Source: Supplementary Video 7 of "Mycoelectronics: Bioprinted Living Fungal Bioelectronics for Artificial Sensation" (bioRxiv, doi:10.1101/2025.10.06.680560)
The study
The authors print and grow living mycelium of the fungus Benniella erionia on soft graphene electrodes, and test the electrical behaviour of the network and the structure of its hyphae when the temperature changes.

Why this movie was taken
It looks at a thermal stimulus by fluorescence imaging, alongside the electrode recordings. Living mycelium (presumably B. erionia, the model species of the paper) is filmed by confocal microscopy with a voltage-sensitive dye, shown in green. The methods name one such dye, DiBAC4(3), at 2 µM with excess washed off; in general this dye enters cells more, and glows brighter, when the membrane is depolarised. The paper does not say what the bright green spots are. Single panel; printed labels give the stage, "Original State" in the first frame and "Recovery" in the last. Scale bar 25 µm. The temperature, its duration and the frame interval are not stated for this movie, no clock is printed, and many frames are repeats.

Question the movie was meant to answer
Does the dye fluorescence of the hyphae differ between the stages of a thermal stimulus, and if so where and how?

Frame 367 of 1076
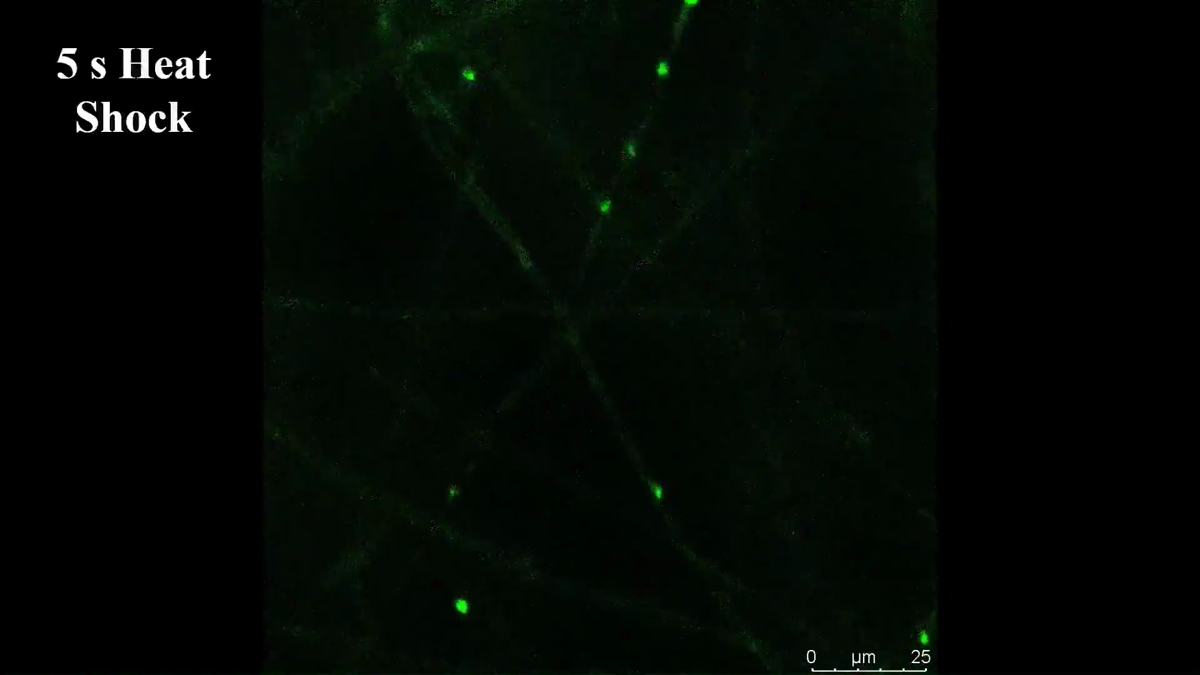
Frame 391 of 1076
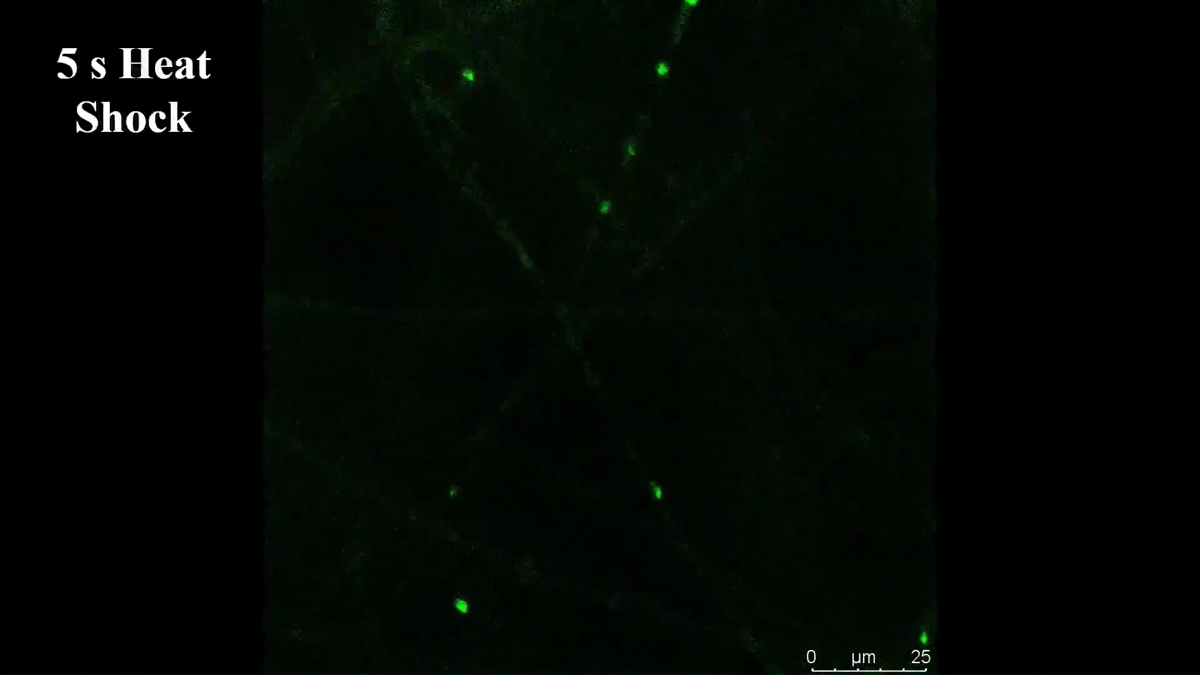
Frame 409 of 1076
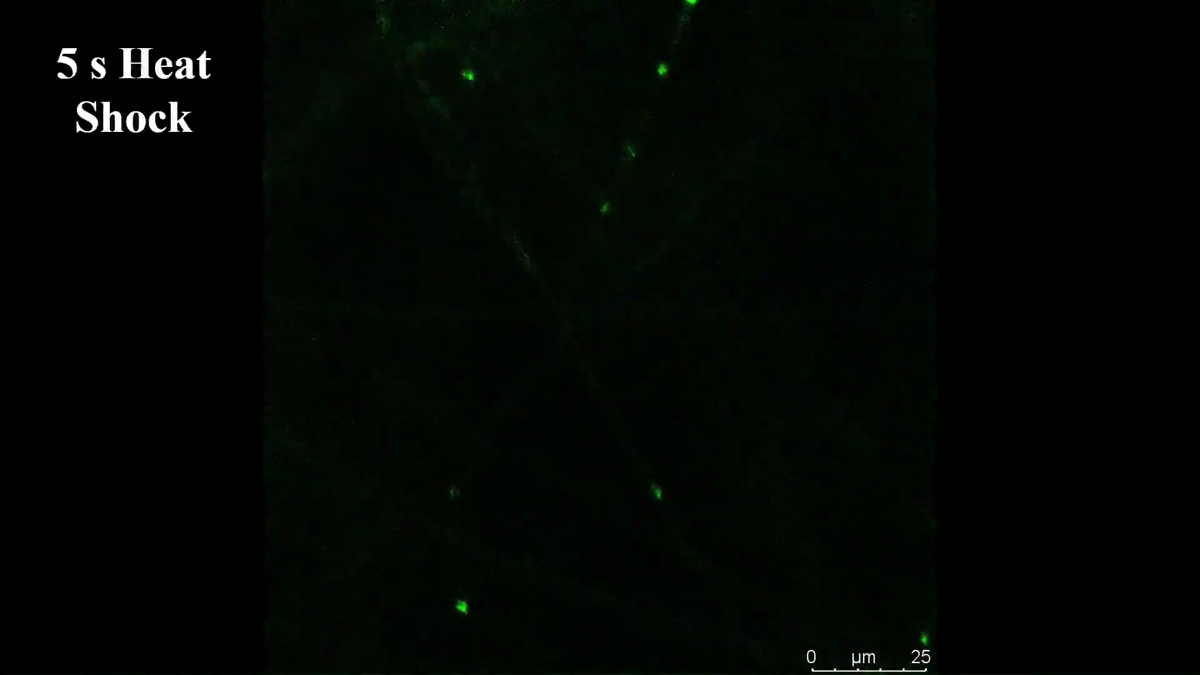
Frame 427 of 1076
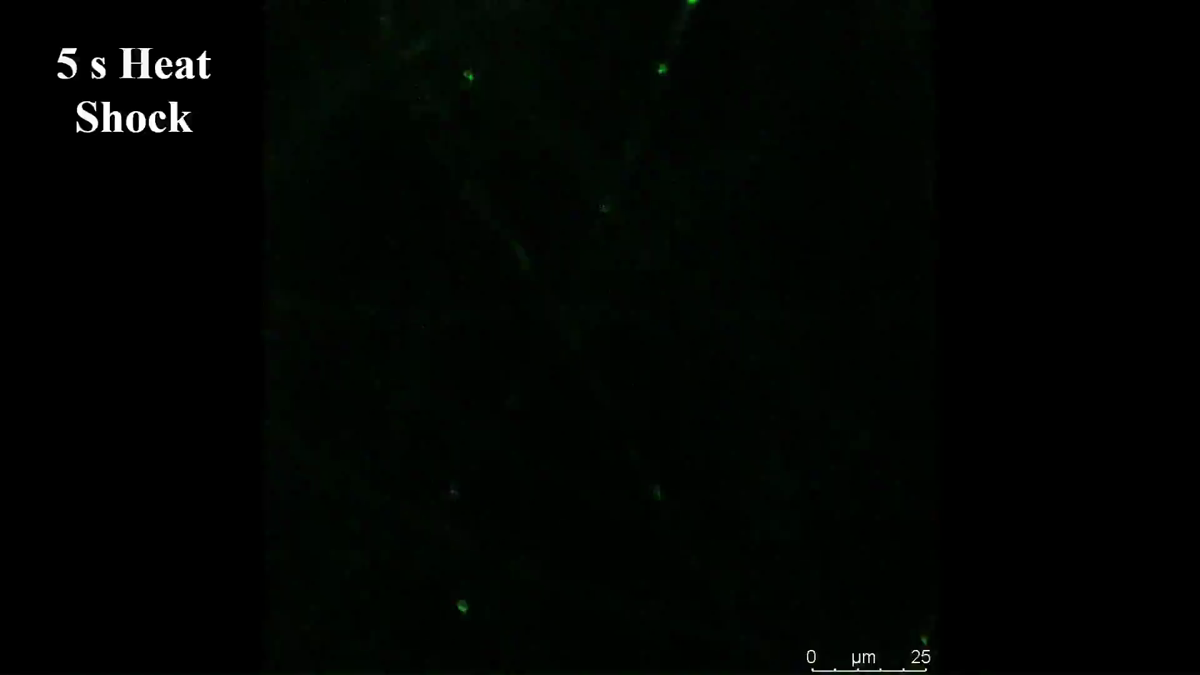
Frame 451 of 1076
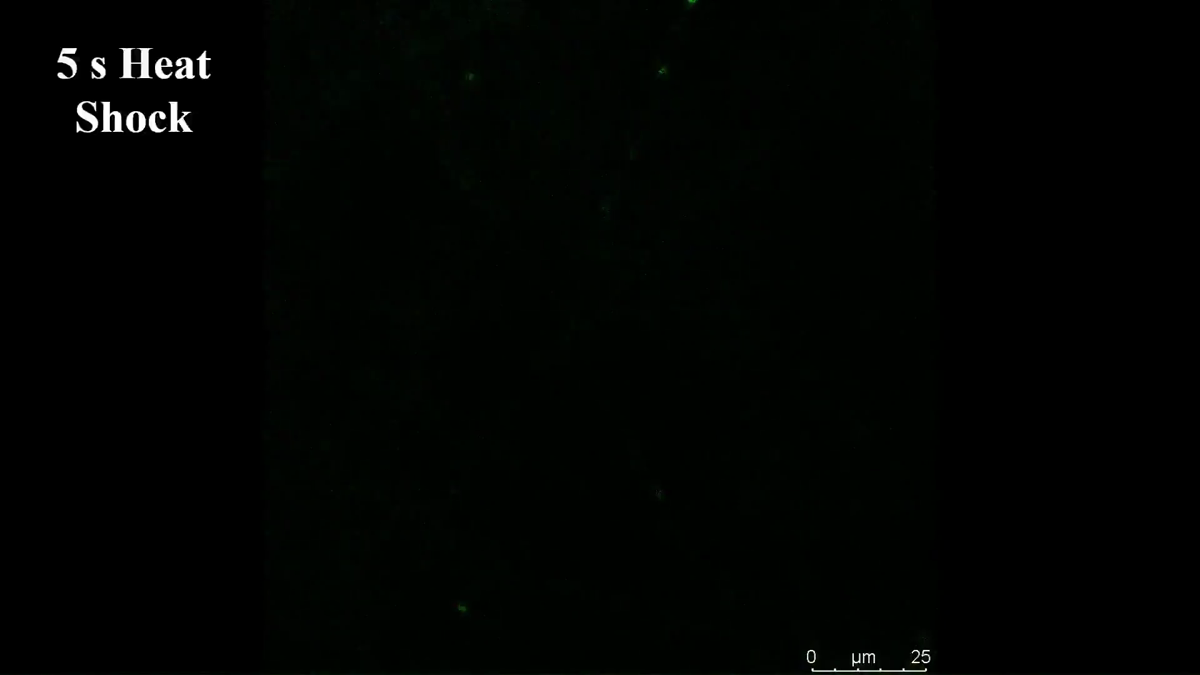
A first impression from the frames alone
The fade accelerates and the return decelerates, unlike first-order bleaching or dye efflux. From the levels in the notes (about 85% at 367, 60% at 391, 45% at 409, 30% at 427, 10% at 451, about 2% at 478), the fractional loss per frame grows several-fold. Constant-rate bleaching or simple efflux would give a roughly constant fractional loss. The return is the reverse: large fractional gains early, small ones late. Inference: this bell-like profile is what thin optical sectioning gives when a sample moves steadily out of the focal plane and later settles back. It also bears on the earlier objection that spots do not broaden: in a confocal microscope a small defocused object dims strongly and may broaden little before it is lost. Continuously changing temperature could also bend the curve, and display contrast or offset could exaggerate the last part.

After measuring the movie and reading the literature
Heated fungus probably slips out of focus
In one movie of stained fungus under heat, the glow fades slowly at first and then ever faster, and returns sweeping across the picture; this may well be the sample tipping out of the microscope's focus and back, but the test that would prove it was not filmed.

The deciding experiment is missing: no z-stack, reference dye or unheated focus series accompanies this movie, and there is one heat event. The cause below is inferred.

What is seen is solid. As the mycelium is heated the glow fades faster and faster: in 40 of 40 tiles and 8 of 8 spots the later fractional loss exceeds the earlier, by a median of 6.3 times in tiles. The field falls to 2% of baseline by frame 479. The acceleration to about frame 420 survives changes of offset and gamma; the last part does not. The return decelerates in 39 of 40 tiles.

The first reader's inference from this shape is only partly right. A delayed constant-rate decay fits the fall badly, but a focal-section Gaussian is not best either, and on the return an ordinary first-order recovery fits better than the Gaussian. Decelerating return is expected of any saturating process.

Space says more. The right half returns 29-36 frames, about three scans, after the left in 4 of 4 row bands, and falls 2-5 frames before it in 4 of 4. Tiles that leave earlier come back later, and brightness does not explain this. Equal-brightness pictures from fall and rise differ, so a single gain or laser change is not enough. The sharp picture also changes in a step: all 35 before-after pairs correlate at 0.84-0.87, below every pair within the baseline (0.91-0.96). A plane that tips out of the optical section and settles back slightly displaced would do all this. In the paper's own z-stack, of other unheated material, the green signal nearly vanishes over focal planes (Fig. S7).

Against it: the eight spots alone do not show the sweep significantly, and three in one row return in the opposite order. The return lag is too long for a rigid plane retracing one path. No new hyphae appear in the dark. Spot narrowing on the fall is not matched on the rise for spot D. A held temperature gradient acting on the dye, with lasting change in the hyphae, could mimic the rest.

The source paper plots the same curve in Fig. S15B, as a temperature response; no focus discussion was found. Thermal focus shift is a known hazard of heated confocal stages (PMC11760603).

Verdict: the shape is real and already plotted; a thermal focus artefact is the likeliest cause (about 65%). What remains is a caution about Movie 7 and Fig. S15, not new biology.

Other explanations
1. Direct temperature effect on the dye (quenching or release) with a held gradient across the field, about 12%. For: exp(-ct^3) starting at 312 fits the fall well; a hotter right side would fall first and return last. Against: about 98% loss is far more than ordinary quenching (established knowledge); heat evens out over about 140 um of water in 0.1-0.2 s (estimate), so a gradient must be held.
2. Voltage-driven dye efflux and re-entry, about 8%. For: DiBAC4(3) dims on hyperpolarisation. Against: loss of everything, bright spots included, within about 5 s by the label. Slowness is not decisive: PMC4942067 gives 0.38 per s for a related probe. A sweep shared by separate hyphae is not expected.
3. Display, offset or codec as sole cause, about 7%. An exponential with black clipping fits about as well as the half-Gaussian (rms 2.75%, degenerate to a line). It does not give opposite tile orders on fall and rise.
4. Haze, condensation or a bubble in the light path, about 6%: would also sweep; untested.
5. Bleaching as main cause: about 1%, since the signal returns. Slow bleaching before heat is likely (Fig. S15B).

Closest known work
Nearest: PMC11760603 (opened), heating devices on a Leica SP8. Same: states that thermal drift, uneven heating of objectives and stages, and coverslip flex shift the focal plane. Differs: plants; no fade curve in the passages read. Left as new: only that Movie 7 and Fig. S15 may be an instance of this known hazard.
PMC11323469 (opened): DiBAC4(3) in yeast; a 2.5 s electrical stimulus gives hyperpolarisation lasting 20 min. Differs in stimulus and far slower recovery.
PMC4942067 (opened): calibration of a bis-oxonol and TMRM; slow redistribution distorts time courses. Different cells and probe.
PMC4536040 (abstract only): focal shift from index mismatch; no heating.
Searches for defocus in a heated voltage-dye recording gave no direct match.

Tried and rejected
Curve shape as the test of defocus: rejected; logistic and exp(-ct^3) beat the half-Gaussian on the fall, first-order recovery beats it on the rise. Falling fractional gains fit any saturating recovery, so the return is not 'unlike' first-order kinetics.
Lack of spot broadening as an objection to defocus: not decisive, spots narrow; but narrowing is not proof either.
Brightness threshold as cause of the sweep: rejected, base brightness alone explains R2 0.23 of return time, with position 0.94.
Elapsed time as cause of the before-after picture difference: not supported, within-period correlation hardly falls with gap; gaps there are shorter than the heat interval.
Sweep in single spots: tested, not significant in 8.
First tile map and first masks included black margin; redone. Single-frame correlations replaced by averaged windows. Movie 6 sharpness alternates with the codec and was not used.

